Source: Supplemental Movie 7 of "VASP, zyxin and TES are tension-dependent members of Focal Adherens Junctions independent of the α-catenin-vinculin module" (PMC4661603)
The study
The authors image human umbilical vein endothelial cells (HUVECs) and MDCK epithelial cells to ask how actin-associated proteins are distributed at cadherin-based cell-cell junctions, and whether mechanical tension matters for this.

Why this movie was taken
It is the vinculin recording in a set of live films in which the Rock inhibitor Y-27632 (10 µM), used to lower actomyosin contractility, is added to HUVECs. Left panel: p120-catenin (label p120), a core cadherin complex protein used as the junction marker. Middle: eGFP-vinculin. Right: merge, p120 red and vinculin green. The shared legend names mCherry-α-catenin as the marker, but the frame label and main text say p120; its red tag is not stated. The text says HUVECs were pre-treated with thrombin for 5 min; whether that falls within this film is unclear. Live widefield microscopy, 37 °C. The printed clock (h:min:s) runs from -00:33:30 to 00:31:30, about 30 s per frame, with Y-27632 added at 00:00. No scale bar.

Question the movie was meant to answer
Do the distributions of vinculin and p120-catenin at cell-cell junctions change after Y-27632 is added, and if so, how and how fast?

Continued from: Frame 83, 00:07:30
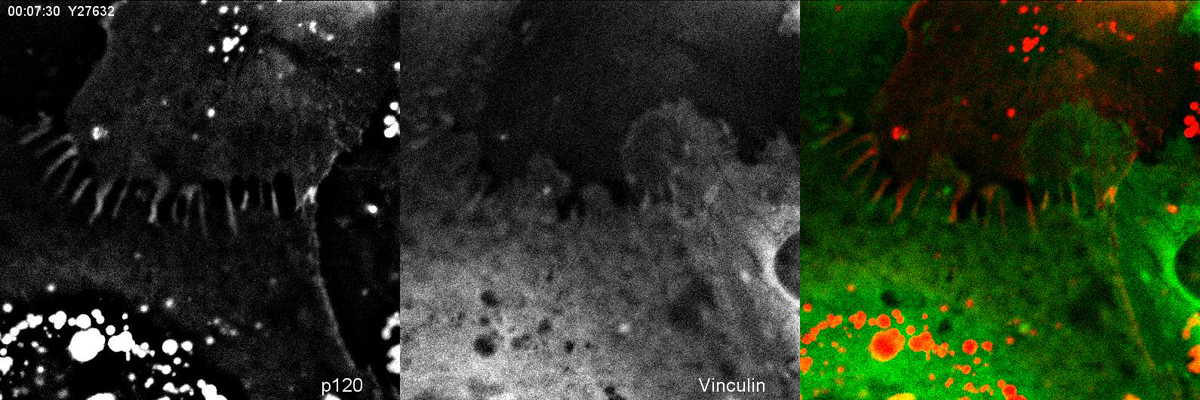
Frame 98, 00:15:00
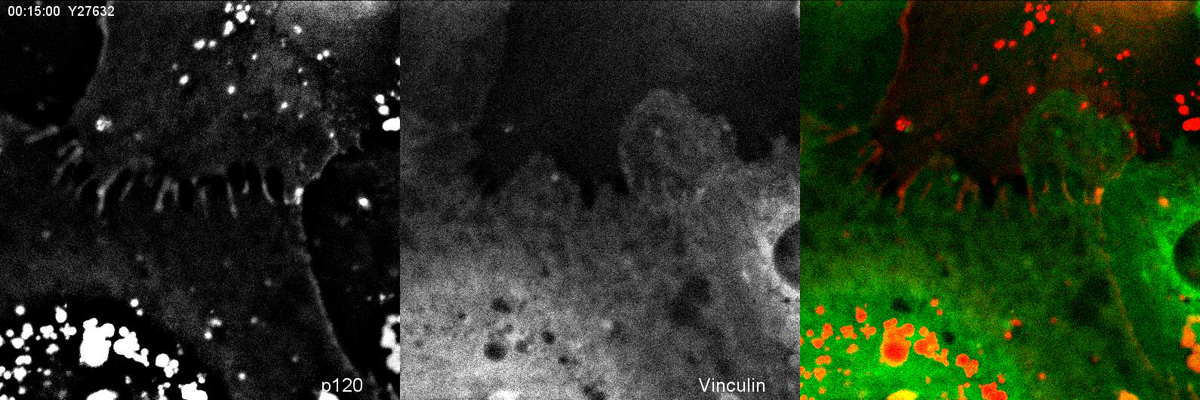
The endothelial cells are now relaxing the order of the junction as well as its position. The p120 row keeps creeping toward the central cell, but much more slowly than in the first minutes, as if the fast recoil were over and slower remodelling had taken its place. Up to about 13.5 min most fingers can still be followed as they move and dim; by 15 min several are shorter, less parallel or joined at their bases, including a mid-border pair that forms an arch, and the row is shallower. Slack actin bundles probably let the cadherin clusters shorten and draw together; bleaching could add to the dimming but not to the change of shape. The fingers still persist, so cadherin adhesion survives without visible vinculin enrichment.

Elsewhere contacts become smoother. A thin p120 line appears by 15 min along the far left edge of the lower cell, where no line was visible before, and the lower-right border stays continuous while it moves toward the lower cell, probably as the right-hand neighbour spreads.

The vinculin-rich fan holds its ground without rebuilding adhesion spots, and the lower cell's left lobe spreads again, making its withdrawal temporary. Vinculin-poor notches between them narrow, probably as membrane fills spaces no longer held open by pull.

A diffuse p120-channel body crosses the left fingers at 11–12.5 min and leaves, so that brief brightening is probably not recruitment.

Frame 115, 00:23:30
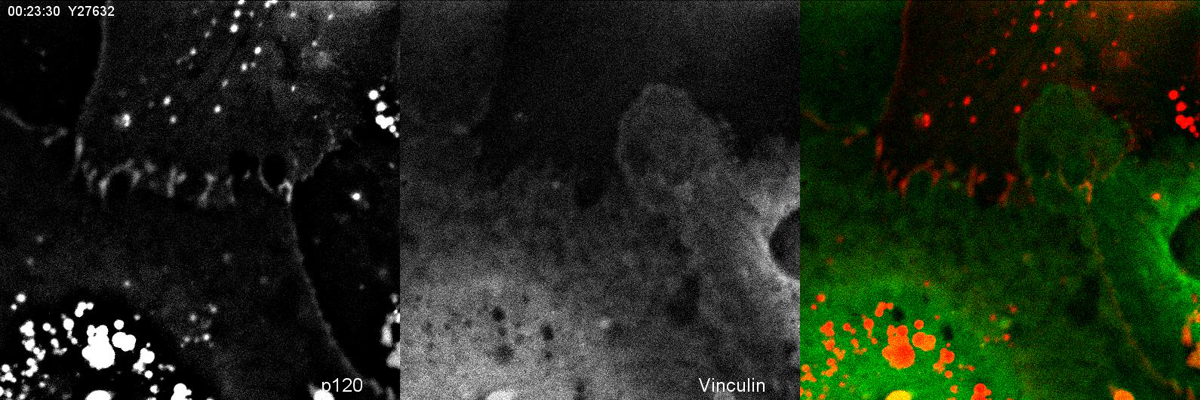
The endothelial cells have now turned much of the loaded, comb-like junction into a slack, irregular one. At left, neighbouring p120 fingers condense by 18–20 min, and by 23.5 min a short streak there runs into the central cell's side border. To the left of this corner, the thin p120 line on the lower cell's edge becomes clearer and nearly reaches it, so one contact turns linear while the comb beside it breaks up. Most mid-border fingers keep their direction until about 19.5 min, then shorten, thicken at their bases and lean together, and one pair becomes a rounded arch. The row drifts a little further toward the central cell and the lower-right border continues its slow shift. With little Rock-driven pull, cadherin clusters probably drift together as their actin bundles slacken.

Vinculin forms no new clusters. Both channels and the background drop by about a quarter between 23:00 and 23:30, so this step is a change in illumination or display and not protein loss.

The fan keeps covering the right-hand p120-poor openings, which round up, consistent with lower tension on their edges. A p120 patch fills the space between two mid-border fingers at 22 min and, though dimmer, is still there at 23.5 min. It may be a small overlap where new cadherin contact forms; in other endothelial work such overlaps carry VE-cadherin plaques [PMC7815704].

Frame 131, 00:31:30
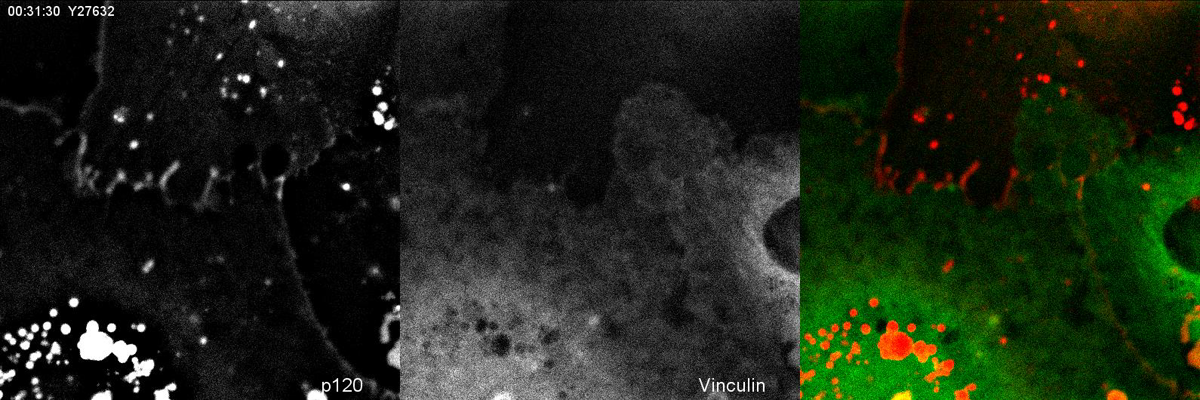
The endothelial cells finish with fewer, less ordered focal junctions, but p120 still clusters where they meet, and the row has almost stopped moving. The arch at left loses its shape by about 27.5 min: its left limb remains as a leaning strand while the other shrinks to short pieces. Next to it, a forked p120 cluster resolves into one smooth, oblique streak. With little Rock-driven pull, neighbouring cadherin clusters probably merge or disassemble; a change in brightness would not explain the new shapes. The p120 patch between two mid-border fingers persists to the end, probably a lasting small overlap.

A few short fingers still stand across the border, so Rock inhibition has not fully straightened it; residual tension or slow cadherin turnover may keep them. By contrast, the lower cell's far left edge now carries a continuous, smoothly bent p120 line, and the lower-right border stays continuous. Vinculin has not re-clustered along the comb-like border.

The vinculin-rich fan holds its ground, but the vinculin-poor notch beside it widens, reversing the earlier narrowing. Overall, vinculin clusters faded within about three minutes, the p120 row began to recoil in the first minute and slid on for some 24 minutes, and its comb-like order broke down mainly after 13 minutes. Without washout, reversibility remains untested.

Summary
Endothelial cells couple VE-cadherin junctions to contractile actin. In other work, actomyosin pull opens α-catenin, recruiting vinculin, and Rock maintains that pull. From -33:30 to about -21:00, the central cell's lower border held p120 fingers perpendicular to the contact with steady vinculin along them, as in focal adherens junctions, while the lower cell's lobes slowly spread. At -20:30 the cells changed state: vinculin clusters brightened by about 30% within a minute, lobes drew back, and over twenty minutes the fingers lengthened into the lower cell. A field shift and drifting bodies at that moment suggest an addition, possibly thrombin. Y-27632 therefore met a border under rising load.

After Y-27632, vinculin clusters lost about half of their excess signal by 1–1.5 min and were mostly faint by 3 min; substrate streaks were nearly gone by 7.5 min. The p120 row recoiled toward the central cell from the first minute, undoing its twenty-minute advance in about three, and crept on until about 24 min. Lamellae spread, notably a vinculin-rich fan across the central cell, probably because retraction weakened. The fingers shortened, leaned together and merged mainly after 13 min. By 31:30 a few short p120 clusters remained, a thin p120 line had formed at the far left, and the lower-right line was still continuous.

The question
Yes, both distributions change, in different ways. Vinculin leaves its clusters within about 1–3 min, with no visible re-clustering along this border by 31:30. p120 stays at the junction: its row shifts at once, still sharp and perpendicular at 3:00, and its fingers become fewer, shorter and irregular mainly between 13 and 31 min.

The movie answers the order of events clearly for this border, but why they happen only partly. There is one field and no vehicle control or tension readout, and whatever happened at -20:30 is unlabelled. Bleaching and a brightness step in both channels at 23:30 complicate late intensities. Vinculin expression is uneven, and nearby focal adhesions contribute to its signal, so exclusively junctional loss cannot be measured. Washout is not shown.

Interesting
1. Vinculin lies along the p120 fingers at first, but the vinculin gained after -20:30 sits mostly beside them. These spots may be focal adhesions of the lower cell's margin, making this a mixed cell-cell and cell-substrate border. I am moderately sure. Imaging paxillin, VE-cadherin and vinculin together by TIRF and confocal could separate the pools.

2. The fan covers p120-poor openings that round up but persist (3:00 to 31:30). In other endothelial work, lamellipodia that overlap a neighbour form new VE-cadherin contacts and close gaps [PMC7815704]; here the coverage is visible, but a barrier role is a guess. A membrane marker, a local permeability assay and Rac or Arp2/3 inhibition would test it.

3. The row reverses direction twice, at -20:30 and at 0:00, each time within a minute of the vinculin change. Its position may report the balance of pull between the two cells; focal adherens junctions move toward the cell that pulls harder [PMC4947187]. The motion is clear, the force reading is inferred. Precisely timed thrombin and Y-27632 with traction force or cadherin tension-sensor imaging would test it.

